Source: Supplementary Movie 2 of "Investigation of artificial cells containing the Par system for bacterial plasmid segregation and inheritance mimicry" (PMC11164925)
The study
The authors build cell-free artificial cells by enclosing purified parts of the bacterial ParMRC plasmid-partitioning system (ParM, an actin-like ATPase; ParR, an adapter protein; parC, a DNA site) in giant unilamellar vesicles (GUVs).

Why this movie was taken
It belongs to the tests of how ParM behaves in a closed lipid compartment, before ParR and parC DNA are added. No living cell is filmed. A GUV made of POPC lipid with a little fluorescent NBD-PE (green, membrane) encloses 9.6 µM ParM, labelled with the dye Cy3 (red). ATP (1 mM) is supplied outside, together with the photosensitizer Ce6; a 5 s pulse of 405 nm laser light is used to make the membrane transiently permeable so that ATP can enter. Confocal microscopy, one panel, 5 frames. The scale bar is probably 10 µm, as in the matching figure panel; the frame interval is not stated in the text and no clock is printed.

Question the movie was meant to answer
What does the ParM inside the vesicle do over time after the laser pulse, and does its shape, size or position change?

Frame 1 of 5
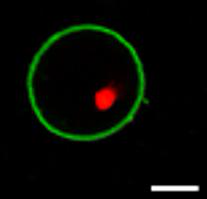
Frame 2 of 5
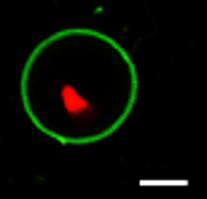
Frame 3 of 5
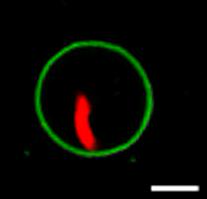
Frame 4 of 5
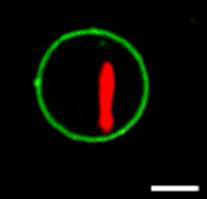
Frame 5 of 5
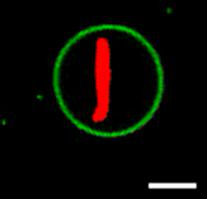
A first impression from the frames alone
ParM goes from a thick, irregular body to a narrower rod, which tilting of one straight rod does not fully explain. Seen: the body in frame 1 is about 4 to 4.5 µm across even in its narrower direction. Frame 2 shows a wedge with a broad base. In frames 3 to 5 the rod is only about 3.0 to 3.3 µm wide. Geometry: a thin section through a straight 3 µm cylinder gives an ellipse whose short axis stays 3 µm at any tilt, so it cannot give a 4 µm body or a wedge. Inference: the early object was probably thicker or more disordered, and ParM may have been remodelled into a fibre, for example by alignment inside a dense cluster or tactoid-like body. A hooked or kinked rod cut obliquely, or blur plus saturation, could still mimic this.

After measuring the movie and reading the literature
Early ParM clump looks wider than later rod
In the one vesicle filmed, the ParM clump at the start looks about a quarter to a third wider than the rod it is followed by, which tilting one straight rod did not reproduce in a model, but whether the clump was truly thicker or a bent, blurred rod cannot be decided from single clipped slices.

In this one vesicle, ParM appears first as a compact body, then as a rod. The question is whether the body was really thicker or only looked so.

Seen: at half of full scale the width is 3.8 and 3.7 um in frames 1 and 2 and 3.1, 2.8 and 2.8 um in frames 3 to 5, while length rises from 4.9 to 17.7 um. Both early frames exceed all later ones at five of five thresholds. The quoted 4-4.5 um needs a low threshold. The wedge in frame 2 is present.

The decisive tests, an unsaturated z-stack and a measure of filament alignment, cannot be run. Every frame is clipped, the wide frames are the softest, and in frames 1 and 2 one end fades over 1.7-1.9 um while the sides stay sharp. These tails suggest that part of the body leaves the focal plane (inference).

I tested the geometry with a random search of blurred, clipped models. No straight rod of the later width matched frame 1 (0 of 1484) or frame 2 (0 of 1484). Bent rods matched frame 1 in 16 of 1404 cases and wider bodies in 103 of 1495; with the saturated fraction included, 0 and 25. For frame 2, bent rods and wider bodies fit about equally often, 13 and 19. This went against my first preference for a bent rod. It is not proof: wider bodies were given extra width by design, the model saturates more than the movie, and motion, gain changes and the wedge outline were not modelled.

Other measurements speak against a general effect. In Movie 1 the droplet rod re-thickens, and at the high threshold its first and last widths agree. Fig. 4b shows no obvious thinning by eye, whereas Fig. 4c starts from an irregular body.

The paper shows these frames in Fig. 3d and plots length only; I found no width or depth analysis. Controls keep ParM diffuse, so the '0 s' body is already condensed. ParM asters and bundled spindles on beads are known in droplets, and actin condensates pass from spheres to rods, so a real change would be a new case of a known kind.

I therefore support the narrow claim, that one straight tilting rod is not enough. A truly wider early body is slightly favoured (about 45%) over a bent, blurred rod (about 35%) or differences between frames (about 20%). Remodelling by filament alignment is untested.

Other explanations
(1) A bent or hooked ParM rod leaving the focal plane, with blur and clipping (about 35%). For: one-sided soft tails; bend in frame 3 and kink in frame 5; hand-set bent rods gave 3.6-4.3 um when axial blur was sigma 2-3 um. Against: only about 1% of random bent rods match frame 1 and none with the saturated fraction; most matches need axial blur above 1 um. My first draft preferred this; the search went against it. (2) Frames with different gain, processing or depth, or not one continuous series (about 20%). For: bar position moves and fitted radius goes 12.1 to 11.3 um; frame 5 edges are sharper. Against: gain alone does not explain tails or wedge. (3) One straight rod of the later width merely tilting: 0 of 1484 for frame 1 and 0 of 1484 for frame 2; rejected within the model. (4) Pixel noise or compression: rejected; 4-5 px difference at five thresholds. Constant-volume reshaping: disfavoured; a frame 1 ellipsoid of 4.9 x 3.8 x 3.8 um is about 37 um3, the frame 5 rod about 108 um3 (inference), unless mass lay out of plane.

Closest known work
PMC11164925 (opened): same images, reported as length growth. PMC6899551 (opened at keyword passages): nearest other ParM work; R1 ParMRC asters up to about 3 um and long spindles, bundles of more than 20 filaments by TEM, also in water-in-oil droplets, but nucleated on ParR-parC beads; no clump narrowing into a rod in the passages read. PMC13039813 (opened at keyword passages): nearest kind; VASP-actin condensates pass from spheres to ellipsoids to rods, different protein and a condensate-forming crosslinker. PMC11322001 and PMC13205108 (abstracts only): tactoid-shaped bundles of peptide-DNA and microtubules. Left as new, if real: a wide ParM-only body narrowing as it lengthens in a vesicle.

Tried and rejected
My first verdict (bent tilted rod as the likeliest cause, artefact) was lowered after the random search. The earlier figure of 3.25 um as the limit for a straight rod is corrected: the wider search reached 3.69 um among objects under 7 um long, yet none matched frame 1 or 2 jointly. Total red as a mass measure: about threefold rise, clipped and single-plane, not used. Lumen red as a protein budget: 0.4-1.6 of 255 in frames 1-4, no value for frame 5.

